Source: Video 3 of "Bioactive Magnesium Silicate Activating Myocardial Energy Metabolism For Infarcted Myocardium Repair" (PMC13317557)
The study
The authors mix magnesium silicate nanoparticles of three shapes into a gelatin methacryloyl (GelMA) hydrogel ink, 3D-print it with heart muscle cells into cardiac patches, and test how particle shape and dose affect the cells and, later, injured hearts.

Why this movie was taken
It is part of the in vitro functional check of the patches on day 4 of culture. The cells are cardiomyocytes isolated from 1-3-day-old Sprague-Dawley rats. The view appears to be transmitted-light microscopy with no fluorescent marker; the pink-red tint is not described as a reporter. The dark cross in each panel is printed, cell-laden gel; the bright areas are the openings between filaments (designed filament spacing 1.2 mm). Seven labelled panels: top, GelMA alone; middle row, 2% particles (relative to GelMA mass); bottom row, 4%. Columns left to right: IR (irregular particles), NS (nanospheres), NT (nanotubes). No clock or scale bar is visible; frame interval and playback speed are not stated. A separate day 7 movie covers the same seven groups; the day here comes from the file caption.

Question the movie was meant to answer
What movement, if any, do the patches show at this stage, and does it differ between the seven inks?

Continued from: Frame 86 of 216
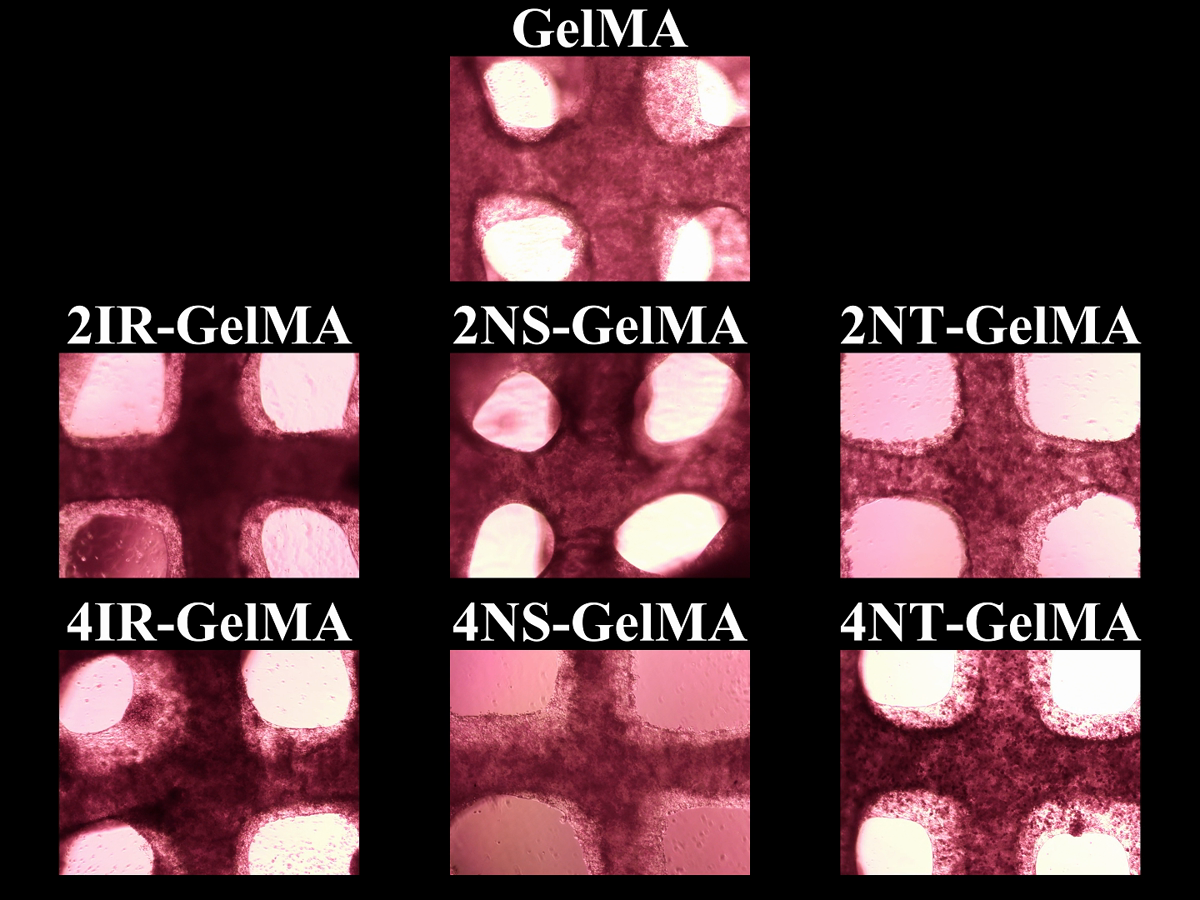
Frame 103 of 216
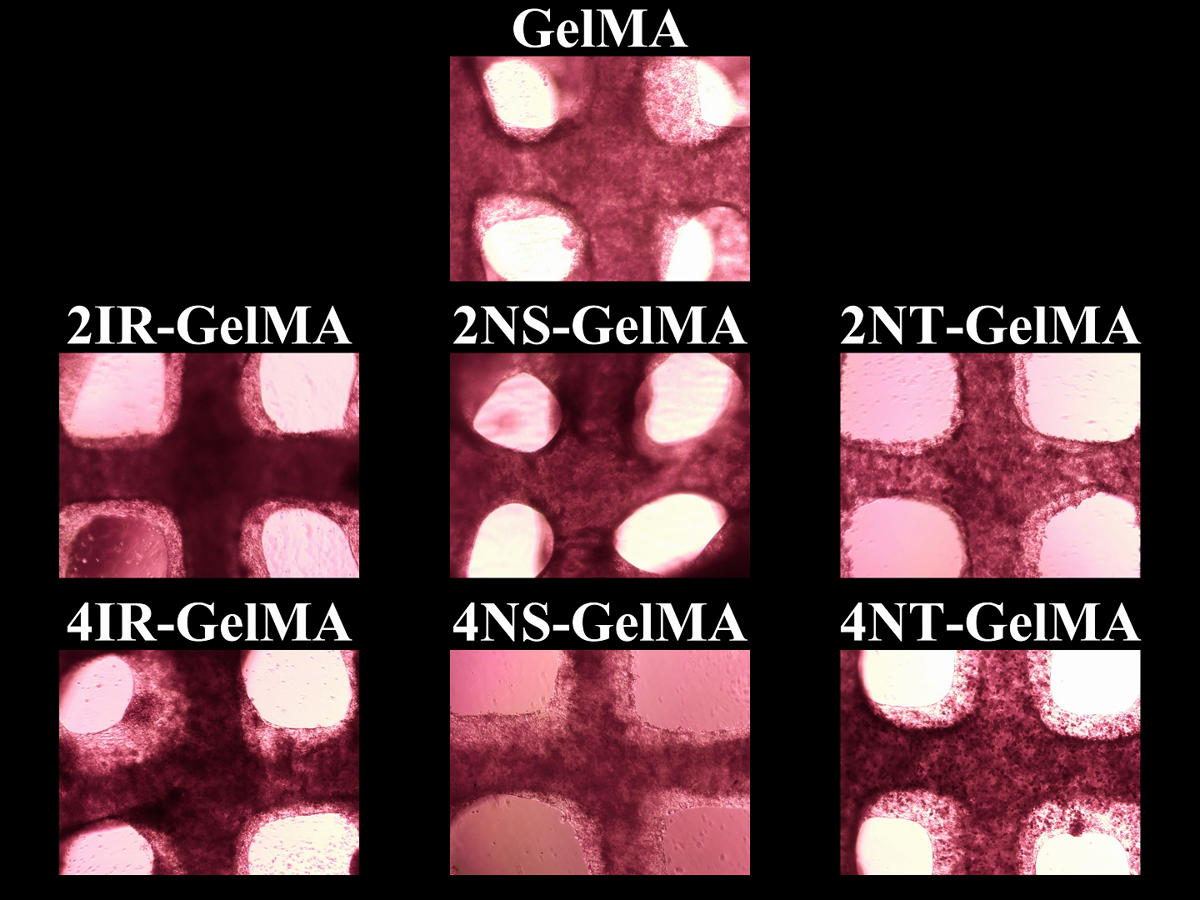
The cardiomyocytes of both nanosphere patches beat in this stretch. 2NS-GelMA is displaced around frames 93–99 and rests by 100; 4NS-GelMA pulls near frame 90 and again near 103. The slightly different spacing lets the two drift in and out of step. 4NS-GelMA moves less than half as far, so doubling this shape's dose does not enlarge the visible movement in these samples.

The mesh may hide part of the force. Each crossing is held by filament arms, so cells pulling in opposing directions can raise tension with little shortening, much as muscle does when its ends are fixed. A crossing that translates is being pulled more strongly from one side, or is less firmly held on the other. Amplitude is thus an uncertain proxy for contractility.

GelMA alone again shifts slightly near frame 97, and both nanotube patches keep alternating.

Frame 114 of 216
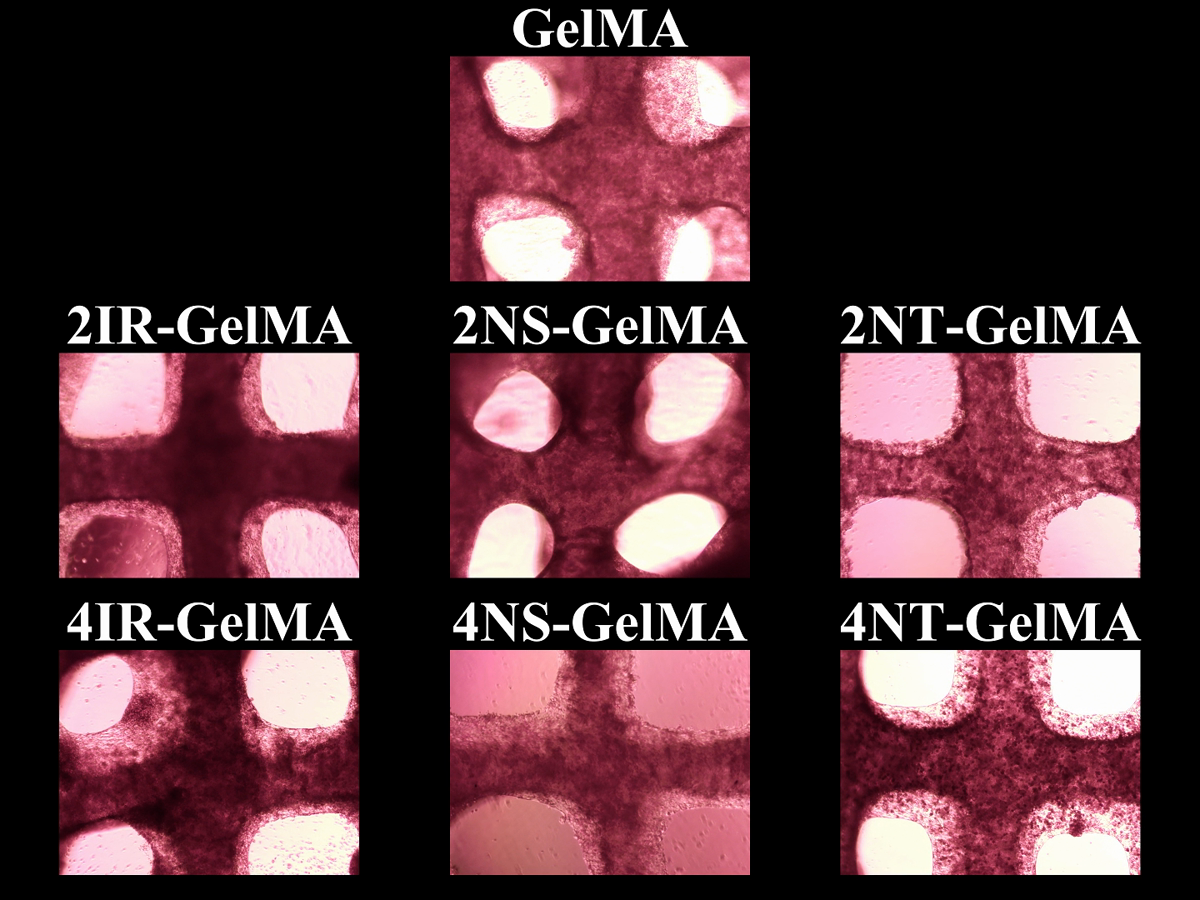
The cardiomyocytes in 2NS-GelMA contract again at frame 107 and the crossing has returned by 114. GelMA alone makes one of its small shifts at the same frame, but its pulls recur about every 11 frames against 12 to 13 in 2NS-GelMA, so the match is a coincidence of phase. In GelMA alone the movement is strongest toward one side of the panel and fades across the crossing, which fits a local beating group whose pull is dissipated in the gel.

Cells without particles can therefore beat at day 4, only with a smaller visible result. Neonatal myocytes must rebuild junctions lost during isolation, and a more limited network could leave the active cells straining only their neighbourhood; firmer anchorage of the crossing is another explanation.

4NS-GelMA shifts near frame 114, and both nanotube patches reach displaced positions at 107 before returning.

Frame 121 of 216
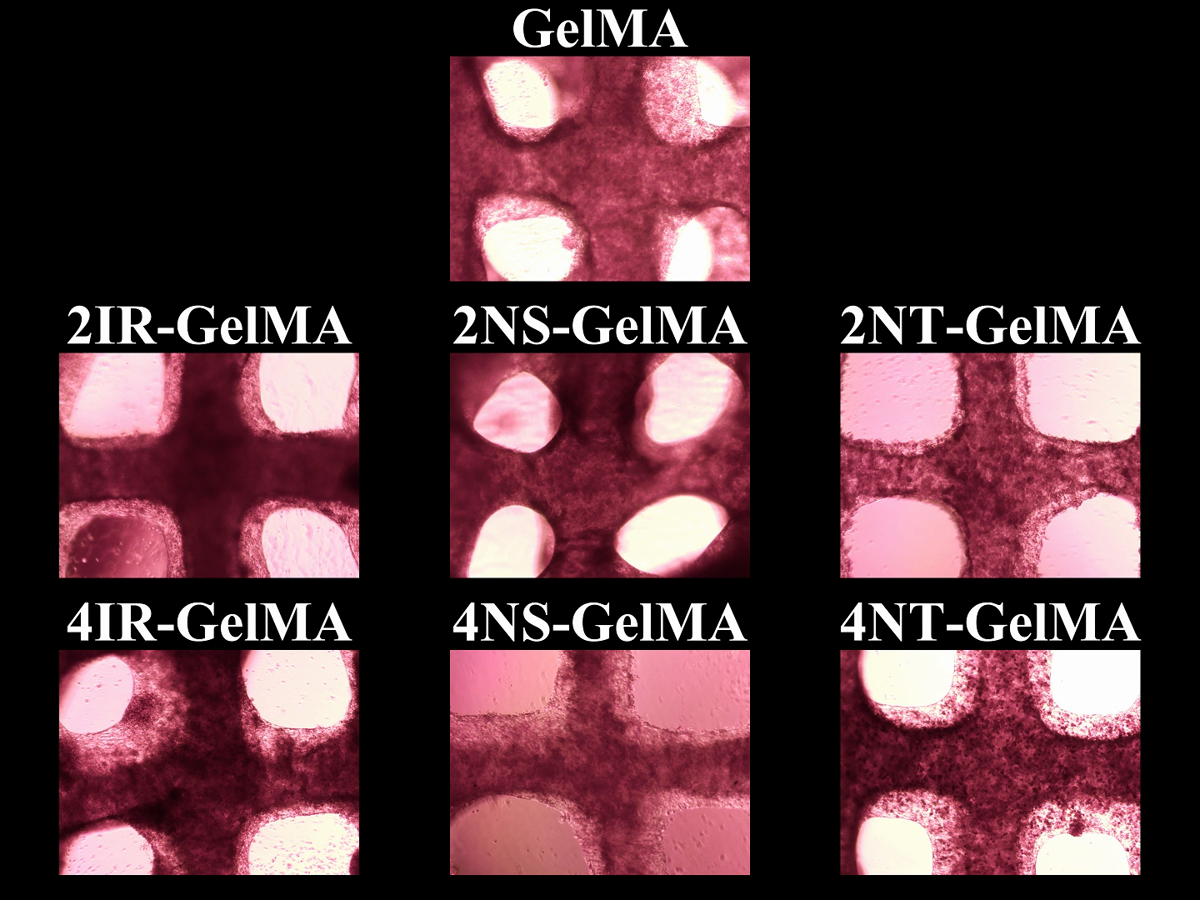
The cardiomyocytes in 2NS-GelMA pull the crossing from rest toward the usual side: it has begun to move at frame 117 and is near its greatest displacement at 121. The margins and the gel between them take part, so the changing rim shading accompanies real displacement. Repetition in one direction fits one established conduction and pulling pattern better than flicker.

4NS-GelMA relaxes from its pull at 114 but makes no full new one. This is a short window, and the recording holds one picture there, so a skipped beat cannot be inferred. GelMA alone shifts only faintly. 4NT-GelMA moves out near 117 and back by 121, and 2NT-GelMA continues to alternate.

The contrast between the two nanosphere patches concerns visible movement, not calcium cycling, which this movie does not report.

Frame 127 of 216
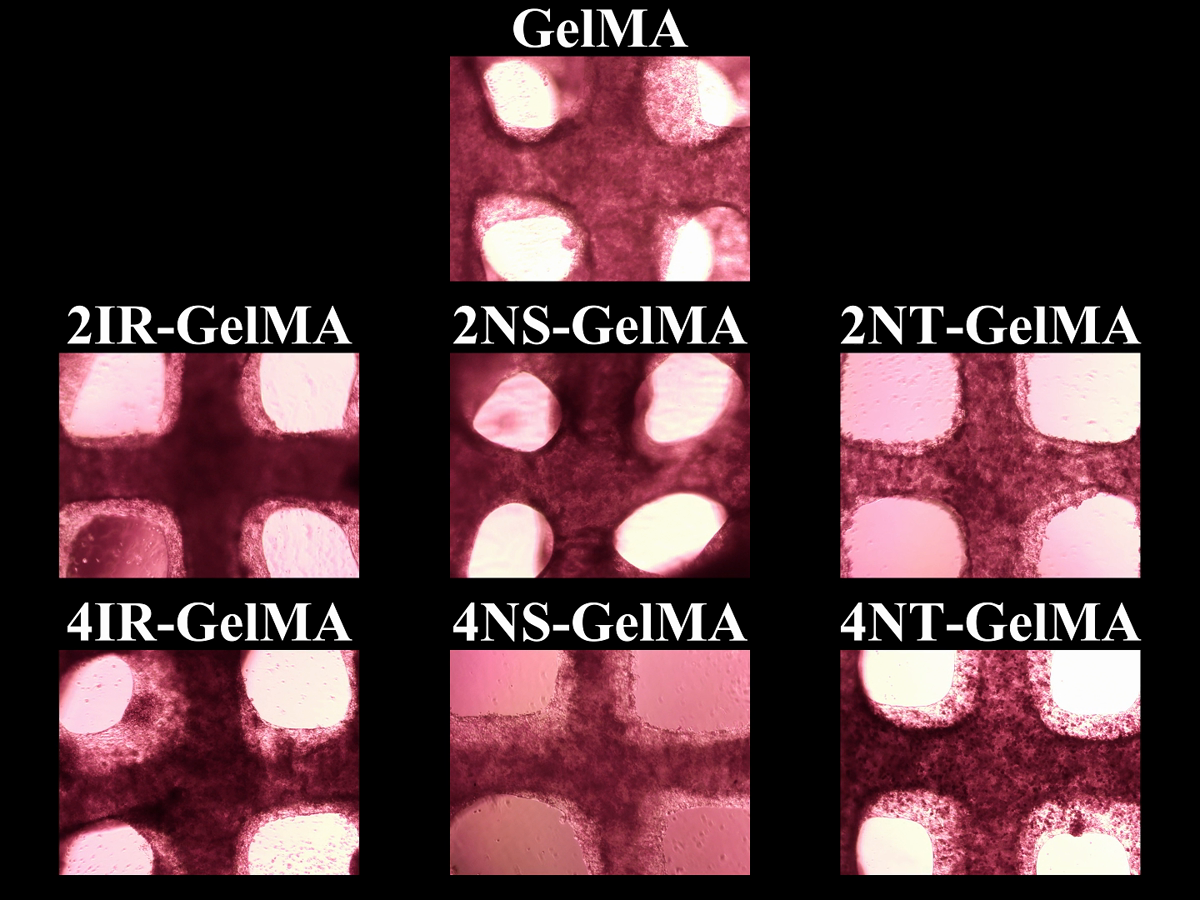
The cardiomyocytes in 2NS-GelMA relax. The crossing, displaced at frame 121, has fallen back by 124 and stays at rest to 127. All its opening edges and the gel between them return together, so this is release of a crossing-wide pull, not an inward tug by a small group on one side. Calcium reuptake lets the sarcomeres lengthen, while elastic energy stored in the gelatin helps restore the position.

4NT-GelMA pulls near frame 124 and returns by 127. 2IR-GelMA reaches a displaced position at 127, and 4IR-GelMA moves slightly with it in time. The two patches have similar spacing between shifts, but nothing links separate constructs physically.

4NS-GelMA moves little. Whether it has paused, weakened or been poorly sampled cannot be told from six frames.

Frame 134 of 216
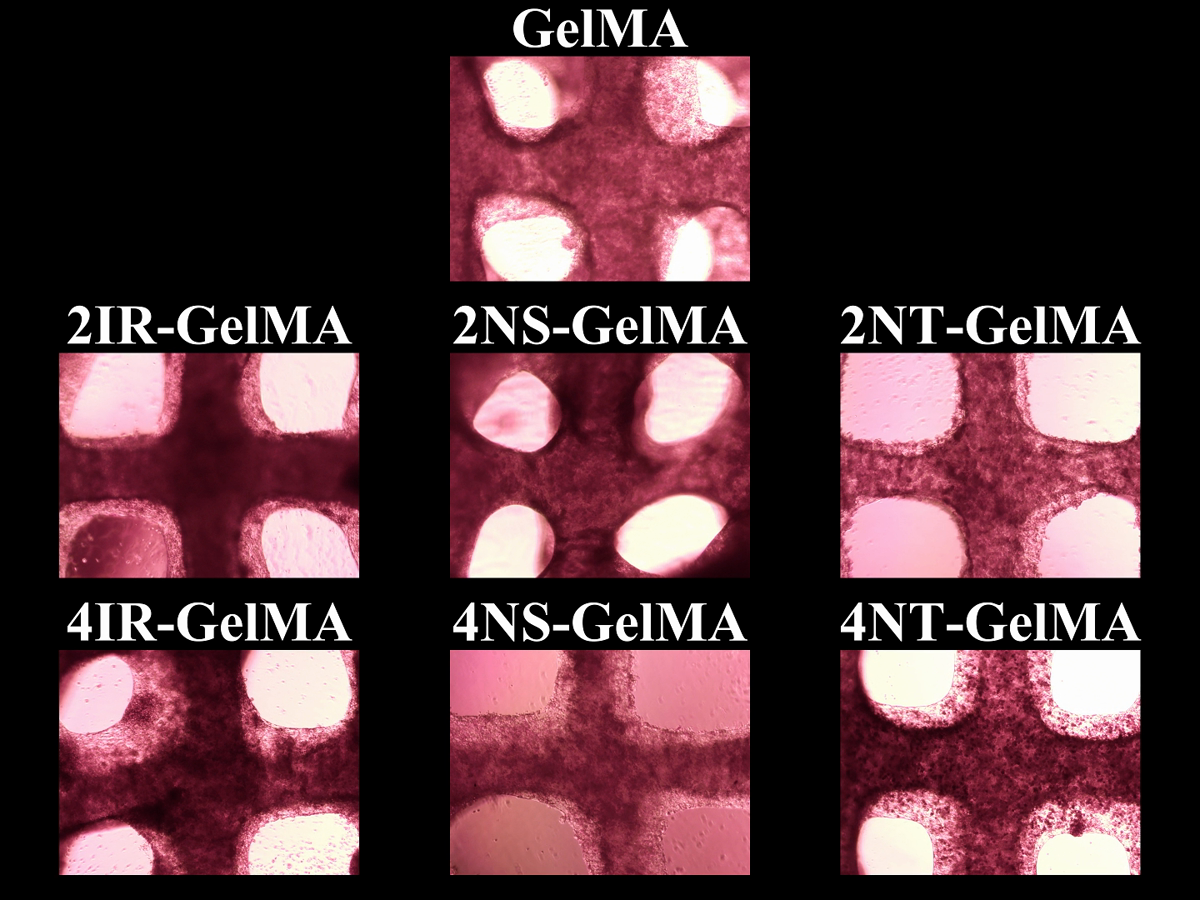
The cardiomyocytes in 2NS-GelMA contract and partly relax again. The crossing is displaced from frame 131 and is on its way back at 134, one rhythm interval after the pull near frame 121. The opening edges and inner gel shift together, so the cells are not merely retouching one rim.

GelMA alone also makes a small, complete shift around 131. 4NT-GelMA, whose rhythm is faster, is displaced again at 134.

4NS-GelMA remains unusually quiet, with weak movement and no full pull for the third short stretch in a row. Young myocyte networks can skip or vary beats, for example when conduction fails at a weak junction. However, this patch's recording holds repeated pictures in places, so the interruption could also be partly one of sampling.

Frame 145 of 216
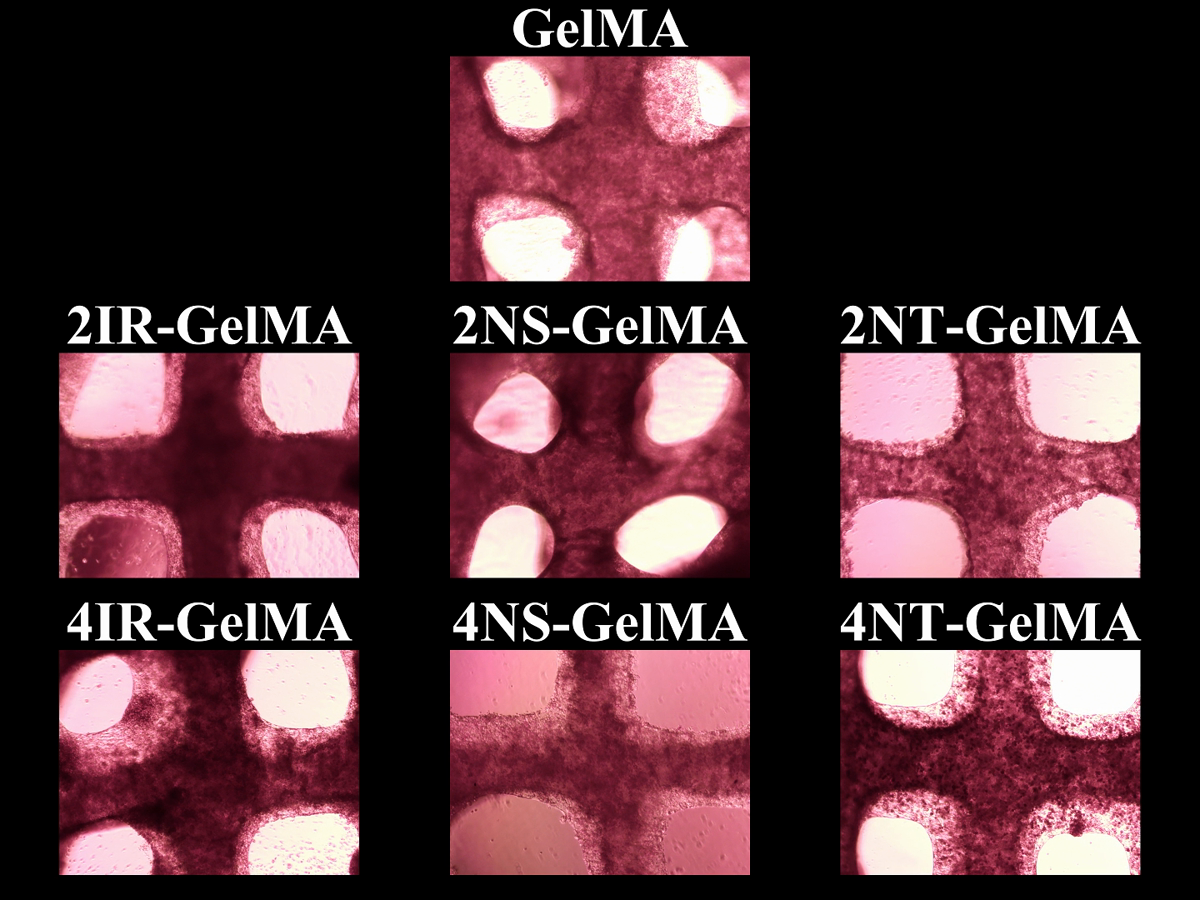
The cardiomyocytes in 2NS-GelMA relax by frame 138 and pull again at frame 145, so the beat suspected at its edges does repeat. The same direction, similar size and similar spacing support spontaneous pacing, and the gel still recoils nearly to its resting position.

4NS-GelMA recovers its movement: its gel shifts out by frame 141 and is still displaced at 145, after the weak stretch before. The stillness was therefore not a lasting loss of contraction, although a held picture makes this pull look longer than it may be. GelMA alone shifts near 141.

2IR-GelMA pulls near 138 and has returned by 145, and the gel at its rims takes part. 4IR-GelMA moves much less, with its clearest small to-and-fro motion at the specks in one opening. Inks with the same particle shape thus differ in movement, so shape alone does not sort these samples.

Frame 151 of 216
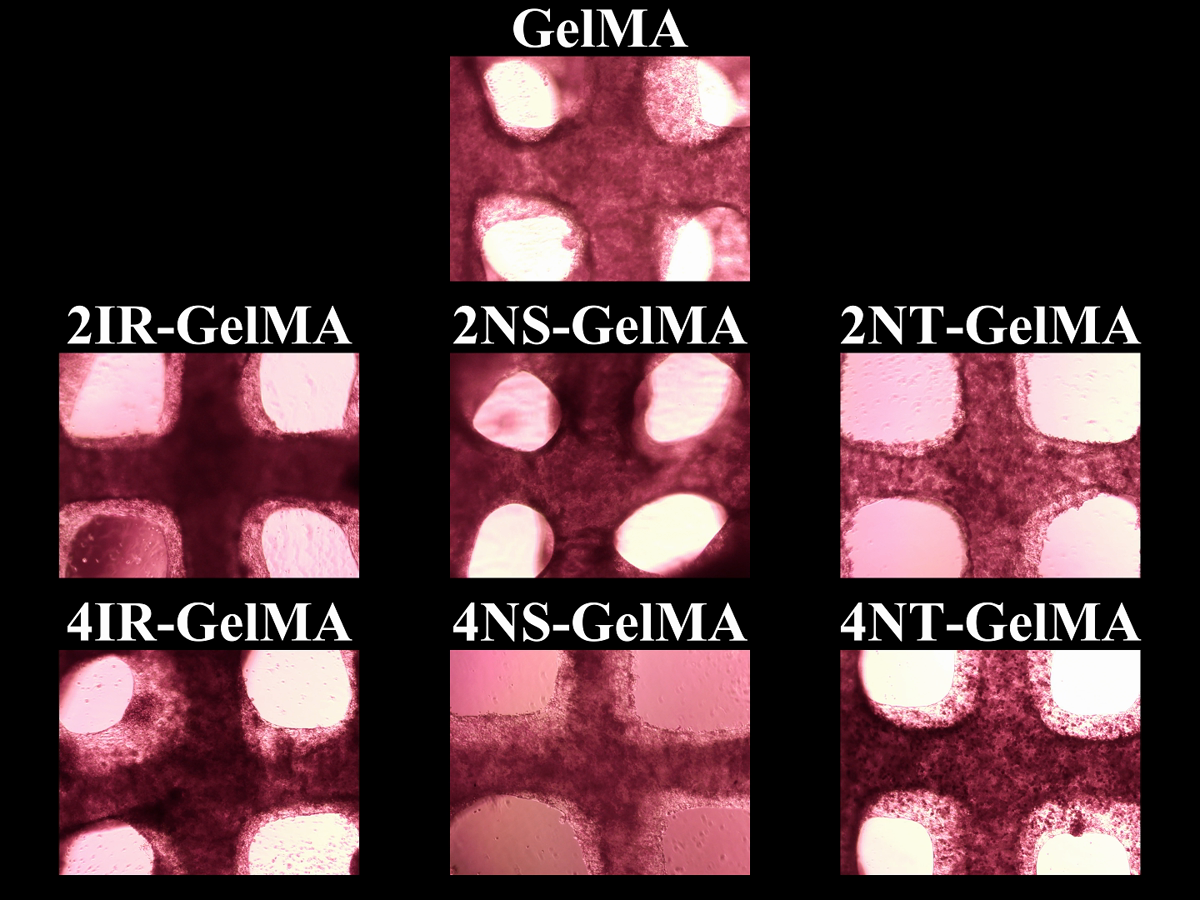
The cardiomyocytes in 2NS-GelMA relax. The crossing goes from its displaced position at frame 145 toward rest at 148 and settles at 151, with several opening edges and the gel between them moving back together. This completes the beat begun in the previous stretch.

4NS-GelMA recoils over the same frames. GelMA alone and 4NT-GelMA do the opposite, moving out to a small displacement at 151, while 2NT-GelMA alternates again. 2IR-GelMA is displaced at 148. This mixture of pulling and releasing patches is further evidence that each construct follows its own rhythm, not a shared disturbance.

A tilt may still contribute to the shading at the 2NS-GelMA rims, since cells can pull unevenly through the gel's depth. The returning motion itself, however, no longer needs passive rocking as its explanation.

